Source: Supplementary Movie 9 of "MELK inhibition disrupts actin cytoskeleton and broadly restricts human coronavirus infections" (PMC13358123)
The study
The authors study MELK in coronavirus infection of cultured human cells, airway organoids and mice, using OTSSP167, a small-molecule MELK inhibitor. One part looks at the actin cytoskeleton of uninfected cells.

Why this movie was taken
It is a magnified view (inset) of part of a Huh7 cell (human liver cancer line) treated with OTSSP167 (0.2 µM); companion movies show DMSO-treated control cells. Cells were incubated for 4 h with the live-cell probe SiR-actin (100 nM), which labels filamentous actin (F-actin), before the drug was added. SiR-actin is the only marker, shown in red; single panel. Laser scanning confocal, 63× oil objective. Methods give one image every 2 min for 3 h, but the text mentions a 4 h observation period; the file has 111 frames, only about 37 distinct, with no printed clock or scale bar, so the time span of this clip and the exact delay after drug addition are unsure. Original pixel size was 0.066 µm; whether the inset was rescaled is not stated.

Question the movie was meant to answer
How do F-actin structures behave over time in a cell treated with the MELK inhibitor?

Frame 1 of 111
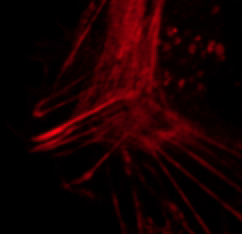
This Huh7 cell holds its shape with stress fibres, bundles of actin filaments crosslinked by α-actinin and pulled by myosin II. In adherent cells generally, their ends are anchored to the substrate through focal adhesions, and tension, filament assembly and severing keep the network in constant turnover. The experiment asks how this network behaves when OTSSP167 inhibits MELK, although the drug can also hit other kinases. SiR-actin reports F-actin only; myosin and adhesions are unseen, and because the probe derives from jasplakinolide it may itself slow filament turnover.

At the start, the cell still has a well-organised, probably contractile network. A broad band of parallel bundles meets a junction from which straight fibres fan out, as expected if pulling forces are balanced there. Several bundles thicken and brighten toward their tips at the cell margin, probably where they are anchored, and one bends back in a hairpin around an edge. Some thinner fibres are beaded or interrupted, which could mean uneven bundling, partial disassembly or fibres leaving the focal plane. Round puncta beside the main band may be actin-coated vesicles, actin aggregates or probe trapped in endolysosomes. As drug exposure before this frame is uncertain, none of these features can yet be attributed to MELK inhibition.

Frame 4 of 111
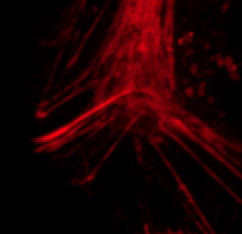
The cell is redistributing tension through its stress-fibre network, pulling the interior actin sideways while its peripheral ends stay held. The main band moves by roughly 1 µm toward the cell interior, but the thick bundle tips and the hairpin at the margin barely move; that difference argues against simple stage drift and supports the earlier inference that the tips are anchored. The neighbouring puncta also move inward, yet they rearrange among themselves and travel toward the junction, so being carried with the band cannot explain all of their motion.

At the junction, the strongest bundle now continues as an arc into fibres on the other side, where frame 1 showed a diffuse mesh. Myosin-driven contraction could have drawn existing filaments into alignment, with crosslinkers then holding them as one load-bearing cable. Below the arc, several thin or beaded fibres fade or disappear, perhaps because they lost anchorage, were severed, or left the focal plane.

So the network is being remodelled rather than uniformly lost. OTSSP167 may contribute, but ordinary stress-fibre turnover could do the same, and this interval cannot separate them.

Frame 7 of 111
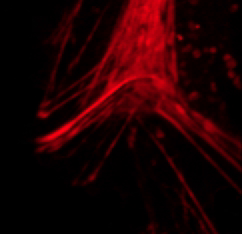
The cell is hauling the junction inward along the main band while its outer anchors hold. The arc's apex and the diffuse mesh beneath it retreat toward the band, yet the thick bundle tips, the hairpin and the nearby short fibre's tip hardly move. The inner ends of the thin fan fibres shift the same way, so they are probably still mechanically coupled to the junction. Myosin II contraction in the band would explain this pull; weakened anchorage farther along the fan could let the mesh follow.

The band becomes denser and brighter, and one hairpin arm now runs into its edge, consistent with filaments being compacted and aligned, though a focal shift could add brightness. The puncta beside it move in different directions, favouring mobile vesicles or endolysosomes over aggregates locked into the network.

F-actin is therefore being gathered and reoriented, with no general collapse. Whether OTSSP167 drives this remains unresolved.

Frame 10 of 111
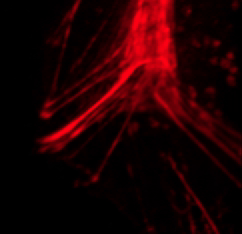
The cell keeps drawing the junction inward, and its main band is condensing into a narrower, denser cable. The arc's apex has retreated further along the band while the outer bundle tips move very little, so contraction against held anchors remains the best explanation. Both hairpin arms now run deeper into the band, and the strongest bundle thickens near the apex, as if myosin II were zipping neighbouring filaments together.

The load path is also changing. The arc no longer passes clearly into the fibres on its far side, which dim, so the continuous cable proposed at frame 4 was at best short-lived.

One long fan fibre has lost its inner stretch, while its outer part stays straight and nearly in place. Severing or local disassembly near the junction could do this; the lack of obvious recoil suggests low tension or attachment along its length, though the lost stretch may have left focus. Loss of such links would let the junction retreat, whether or not OTSSP167 is the cause.

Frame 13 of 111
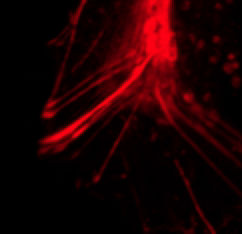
The cell is compacting its main actin cable further, and pulling forces at the junction are finding new lines. The band's core pulls away from its hairpin-side flank, becoming narrower and brighter while that flank thins to a diffuse mesh. Myosin II compaction could do this, perhaps with loss of crosslinks or filaments at the flank. The strongest bundle no longer bends through an arc but enters the core almost straight, as a fibre under tension would. Its outer tip shifts only slightly.

The hairpin arms now fade in the mesh short of the core, so the zipping suggested at frame 10 did not hold for them.

Across the junction, a fan fibre that was straight is now kinked toward a small actin patch, and its inner segment is steeper. A lateral link or local adhesion may be holding the bend; slack is also possible. The detached fibre below bows slightly and its inner end lies farther out, consistent with low tension and continued loss there. OTSSP167's role remains unproven.

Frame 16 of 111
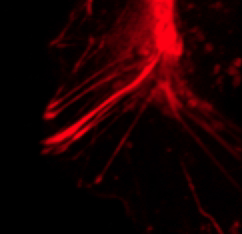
The cell has lost the continuity of its marginal stress fibre while the main cable goes on condensing. The long fibre that ran from the hairpin tip along the cell edge now survives only as short pieces at its two ends. Severing followed by recoil would do this, since the far piece is short and bright, though fast disassembly is also possible. Its adhesion-like tip barely moves, so the break probably lies in the fibre, not at the anchor.

The core's end becomes denser and is drawn further inward. The strongest bundle bends again near it, so frame 13's straight load path was temporary. Below, the mesh gathers into a peak where a fan fibre and a thin outer fibre meet, linked to the core by faint strands.

The detached fibre is now sharply buckled, strengthening the case for slack. A faint concave actin line also appears near the lower margin, possibly a cell edge retracting between anchors. Local failure now accompanies compaction, but OTSSP167's role is unproven.

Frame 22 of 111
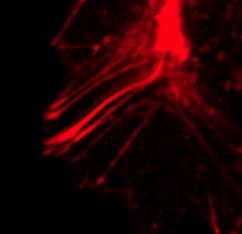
The cell keeps concentrating F-actin in the main cable while load-bearing fibres around it lose continuity. The core grows brighter and broader at its end, but that end now shifts slightly outward and sideways, so steady inward hauling has paused. The strongest bundle bows into an S near the core, tapering where they meet, although its outer tip holds. Slack from weakened coupling, or sideways pull from the mesh, could cause this.

Across the junction, the fan fibre's thick inner segment dissolves into mesh. The detached fibre shortens stepwise toward its outer end and loses its buckle, as retraction or disassembly would predict. The marginal fibre's bright far remnant disappears early, and a straight fibre now follows the margin beyond a more distant anchor, so that part of the edge is again spanned by a cable. Just inside it, a separate short fibre breaks down into two puncta; one sits at the end of a lengthened thin strand from beside the same anchor.

Beside the core, the flank mesh resolves into fine filaments continuous with the hairpin arms, so bundling persists. The concave edge shifts outward and back, weakening my earlier suggestion of retraction. OTSSP167's contribution still needs the control.

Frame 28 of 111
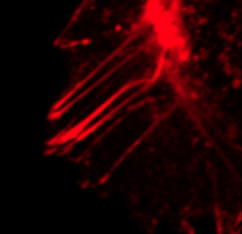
The cell is pulling its flank mesh back into the main cable and re-tensioning the hairpin. The mesh first gathers into a second dense mass beside the core, then joins it, while both hairpin arms straighten and point into that mass. Myosin II contraction would do this, so the separation noted at frame 13 was reversible.

The strongest bundle's bend sharpens where a straighter neighbour joins it. The two may now share load, with the merge point held between their outer tips and the core; slack alone would not predict such a localised bend. All the tips shift by the same small amount in the same direction, which fits stage drift, not anchor slip.

The two puncta left by the short inner fibre briefly line up on a faint strand that reaches from the margin anchor to the gathering mass, then the strand parts. One punctum moves toward the anchor and the other inward, as recoil from a broken link would predict. Across the junction, the mesh peak shifts inward and the thin outer fibre reaches it through a kinked, faint stretch. Local breakage and renewed bundling therefore coexist, still without proof of an OTSSP167 effect.

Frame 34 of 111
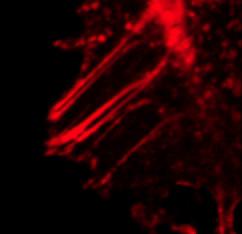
The cell is losing both its transverse fibres and the edge they spanned. The far fan fibres, faint at first, disappear along with the mesh peak, and the thin outer fibre, still anchored, curves to a free inner end, consistent with lost tension. The anchored bundles stay sharp, so defocus alone is unlikely; severing or disassembly is more plausible.

Beyond the hairpin, the straight fibre along the margin disintegrates and the actin-rich edge withdraws, leaving its anchor at the end of a beaded strand like a retraction fibre. At the lower margin, an F-actin-free gap widens between held fibres, reviving the retraction idea I weakened at frame 22.

The core's end turns patchy and less dense, so compaction has reversed there. Meanwhile the strongest bundle straightens, its merge point moving inward as it zips with its neighbour, and one hairpin arm thickens into the core while the other detaches. Surviving load probably runs through these few cables. OTSSP167's role remains unproven.

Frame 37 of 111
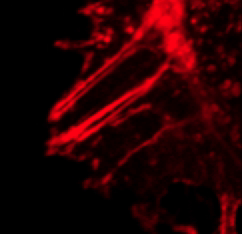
The cell is relaxing part of its inward pull and re-forming links across the junction. The core and the merge point of the strongest bundle shift together toward the lower margin, while the bundle and hairpin tips stay fixed. This looks like a changed force balance, not stage drift. The merged stretch thickens, so the bundle still appears to carry load.

On the far side, a faint strand now runs from the core's end through a diffuse actin patch, and the thin outer fibre reaches that patch through a kink. Its inner end therefore may not have been free at frame 34, or it has since been recaptured; sideways pull at a crosslink or adhesion could cause the kink. A faint curved strand likewise bridges the detached hairpin arm and core, though refocusing could reveal existing filaments.

Loss continues elsewhere: the short fibre beneath the strongest bundle breaks up along its outer stretch. The lower F-actin-free gap widens slightly between persisting fibres. Remodelling thus still includes repair, and OTSSP167's role stays open.

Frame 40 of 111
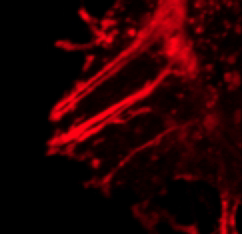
The cell is loosening its actin core while keeping the outer cables anchored and apparently loaded. The core and the adjoining band dim and become more diffuse, yet the outer bundles stay sharp and bright, so general defocus is an unlikely cause. Local disassembly or weaker crosslinking is plausible, although a tilt in focus could contribute. The strongest bundle keeps its bend and outer tip, but its last stretch before the core thins, suggesting a weakening link there.

The hairpin's detached arm rejoins the band alongside its partner, while the curved bridge to the core breaks into faint patches, so the link proposed at frame 37 was short-lived. Across the junction, the strand through the diffuse patch is also lost. The thin outer fibre, however, loses its kink and becomes continuous with its anchor, as re-tensioning or added filaments would predict.

Beyond the hairpin, the withdrawn edge condenses into branched strands ending at held tips, supporting retraction fibres. OTSSP167's role remains unproven.

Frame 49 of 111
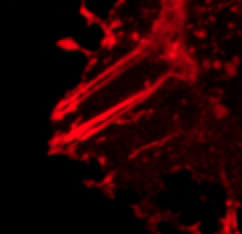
The cell has lost the thin outer fibre's grip on its anchor: the outer stretch vanishes early and abruptly, leaving a bright bead at the new free end. Afterwards the fragment mainly dims and shortens from its inner end. Breakage with brief recoil, followed by disassembly, fits this sequence, so the repair suggested at frame 40 did not last. The anchor patch survives at the margin, again placing the failure in the fibre.

The core and band grow dimmer and patchier, while the strongest bundle stays anchored and now turns sharply into the core's tip. The link I called weakening has held, though a small spur appears at its merge point, perhaps a filament peeling away.

Beyond the hairpin, the edge rounds into concave arcs between held points, and actin gathers in a bulb at one persistent tip. Below, F-actin-free gaps enlarge and multiply. Both suggest the periphery is retracting, but SiR-actin shows no membrane, and attributing this to OTSSP167 needs the control.

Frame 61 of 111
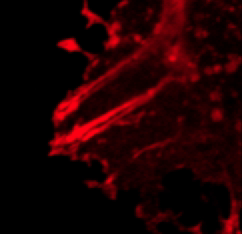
The cell is losing F-actin from the inner ends of its load-bearing cables while their outer ends stay anchored. The core and band dim further, and the core's tip breaks from a continuous edge into patches with one bright bead. The inner hairpin arm fades where it meets the band, and the strongest bundle's last stretch before the core thins, though it still connects. Weaker crosslinking or net disassembly near the junction would explain this pattern. Slight overall dimming suggests bleaching or focus contributes, and saturated tips could hide some loss.

The spur at the merge point shortens early and folds into a compact knot on the bundle, so local bundling continues; that argues against my suggestion of a filament peeling away.

The short branched fibre sheds its inner end as a punctum, and the detached outer fragment dims and bows, consistent with lost tension. The peripheral tips and strands barely change, so edge retraction has slowed while interior loss continues. OTSSP167's role remains unproven.

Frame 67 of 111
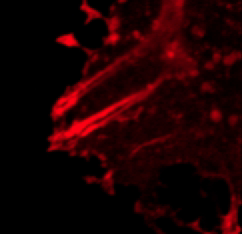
The cell is now in a slow phase: interior F-actin keeps thinning, but the cables neither snap nor visibly recoil. The tips, junction bead and lower strands shift together, so this is stage drift and not contraction. Relative to one another, the anchors hold.

Loss is gradual. The hairpin arms fade and blur before reaching the band, but the strongest bundle dims by about a tenth both in its last stretch before the core and just outside it, so its loss is not concentrated at the inner end here. Disassembly or loosened crosslinks would explain this, though bleaching or slight focal tilt could contribute, and saturated outer tips may hide equal dimming. The bundle's compact knot persists and its course hardly changes, so it may still carry load.

At the margin, a small F-actin-poor gap deepens between the hairpin and bundle tips behind a faint strand, suggesting local cortical thinning. The detached fragment remains bowed, losing its faint inner extension, which suggests slow disassembly or probe-stabilised filaments. The puncta still move independently of the network, again favouring vesicles. An OTSSP167 effect remains unproven.

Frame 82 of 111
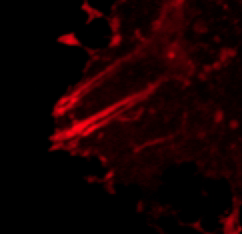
The cell continues its slow loss of interior F-actin without a visible cable break. The main band and core dim and become patchier while the core's bead persists, and the hairpin's inner stretches fade as both anchored tips hold. The strongest bundle still reaches the core through a faint final stretch. Gradual disassembly or loosened crosslinking remains likely, with bleaching adding to the overall dimming.

The detached fragment loses its curved outer tail and lies straighter, while a faint strand appears beyond its inner end. Renewed coupling could have straightened it, but losing the curved part would look similar, so I can't infer recovered tension.

At the lower margin, the thin actin border fades and the F-actin-free gaps begin to merge, consistent with continuing peripheral thinning or retraction.

Beside the core, a separate punctum moves up to join others in a chain, mostly before frame 77. The anchored network does not follow, which favours vesicle transport, probably along unseen microtubules. OTSSP167's role remains unproven.

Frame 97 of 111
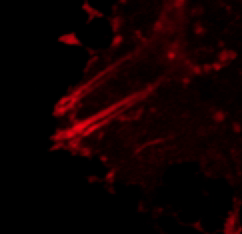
The cell continues to lose filaments throughout its cables while their anchors hold. The hairpin arms thin and fade before the band. The strongest bundle's last stretch loses about 30% of its contrast and the part just outside it about 25%, yet it still stands clear of the cytoplasm. What dissolves is the curved actin along the core's lower edge into which the bundle used to turn, so its link to the core is now less certain. With no visible recoil or tip movement, gradual disassembly or loosened crosslinking fits better than snapping under tension. The core's bead and several puncta stay bright as the fibres dim, so uniform bleaching cannot explain everything, though a small focal shift might favour puncta.

The detached fragment loses its faint inner strand and bows again late in the interval, arguing against the renewed coupling I considered at frame 82.

A punctum beneath the chain moves early to its core-facing end, where it stays, while the nearby mesh fades. Vesicle transport remains likely, but its cargo is unknown.

The lower F-actin-free gap barely grows, so peripheral retraction has nearly stalled. OTSSP167's role remains unproven.

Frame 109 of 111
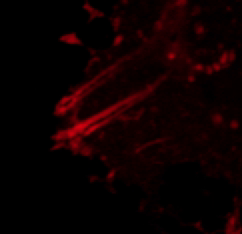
The cell has nearly reached a standstill: its anchored bundle tips hold while the band and the hairpin's inner arms lose a little more F-actin. No cable snaps or recoils, so slow disassembly or loosened crosslinking still fits, with bleaching or focus contributing. The strongest bundle's last stretch persists as a thin fibre that dims slightly and fades out just short of the core's bead. Whether it still transmits force to the core is unclear. The detached fragment stays bowed and slack-looking, without lasting reconnection.

The puncta remain the most mobile elements. Chain members shift back and forth without dispersing, as loosely tethered or confined vesicles might, while the bundles beside them stay put.

Over the clip, this cell passes from active remodelling, with some repair, to slow interior loss around persistent anchors. Attributing that to OTSSP167 still requires the DMSO control.

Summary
Stress fibres hold this Huh7 cell's shape: actin bundles, probably pulled by myosin II, run from a central band to anchored tips at the margin. The clip shows a patch about 30 µm wide. Matched to the clock on the companion whole-field movie, its images are 4–6 min apart and it covers about 174 min.

The cell first gathered F-actin into a dense core as the junction was drawn inward (frames 1–13, 0–20 min). The marginal fibre then broke up (frame 16, 24 min). Transverse fan fibres disappeared and the actin-rich edge withdrew by frame 34 (54 min), even as the flank mesh and hairpin were bundled again. Some links re-formed briefly at frames 37–40 (58–64 min), but the thin outer fibre broke from its anchor by frame 43 (68 min). An F-actin-free gap at the lower margin grew from about 17 to 50 µm² between frames 31 and 67 (48–106 min).

Core, band and cables then dimmed through frame 109 (174 min), without obvious recoil. From frame 64 (102 min) the band lost about 60% of its signal and the strongest bundle's tip about 45%, but the puncta beside the core only about 20%. The outer tips persisted; their early shift matches drift across the whole field. The cell thus passed from active remodelling to slow, uneven loss.

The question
The movie answers partly. In this drug-treated cell, F-actin structures are compacted, broken and selectively lost; they do not vanish uniformly. Frames 1–13 show compaction, 16–34 loss of marginal and transverse fibres with edge withdrawal, 37–40 brief relinking, and 49–109 thinning of the core and cables around persistent anchors.

The companion DMSO movies make a drug effect plausible. Over the same 3 h, a control field keeps thick bundles and anchored margins, and its signal stays steady after an early rise. The treated field's signal roughly doubles by 40–60 min and then falls below its starting level, and beaded, retracted margins appear in neighbouring cells too. Control bundles also bend, merge and shift, so those changes alone are not a drug signature.

This still does not show that MELK inhibition is the cause. One field per condition is compared, there is no pre-drug baseline, and light dose and display scaling may differ. OTSSP167 also inhibits Aurora B, BUB1 and Haspin [PMC4833387]. Probe loading, bleaching or focus could distort apparent gain and loss, although selective fibre loss and geometric changes are harder to explain that way.

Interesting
1. Cables fail along their length or near the core while adhesion-like tips persist (frames 16 and 43; fading inner arms by 109). Severing or crosslink loss may precede adhesion disassembly. I am fairly sure the tips outlast the fibres, less sure of the mechanism; saturated tips hide some late dimming. Image paxillin, α-actinin and myosin II with F-actin; measure traction, and compare DMSO, MELK knockdown and an inhibitor-resistant MELK rescue.

2. A detached fibre stays bowed and slack-looking for most of the second half (frames 61–109, 96–174 min), straightening only briefly near frame 82. Unloaded filaments may disassemble slowly, or the probe may preserve them, since jasplakinolide-based dyes stabilise F-actin [PMC12684325]. Confidence is moderate, as unseen attachments could remain. Laser-cut fibres under SiR-actin, low-level LifeAct or labelled actin, compare their lifetimes, and measure actin turnover by FRAP.

3. Puncta move independently of the bundles and line up in a chain beside the core by frame 58 (92 min), where it persists to the end. They could be endolysosomes holding probe or actin-coated vesicles, perhaps collected along microtubules. Independent motion is well supported; their identity is a guess. Co-image LAMP1, Rab5 and tubulin, disrupt microtubules with nocodazole, and stain fixed cells with phalloidin to separate F-actin from trapped probe.

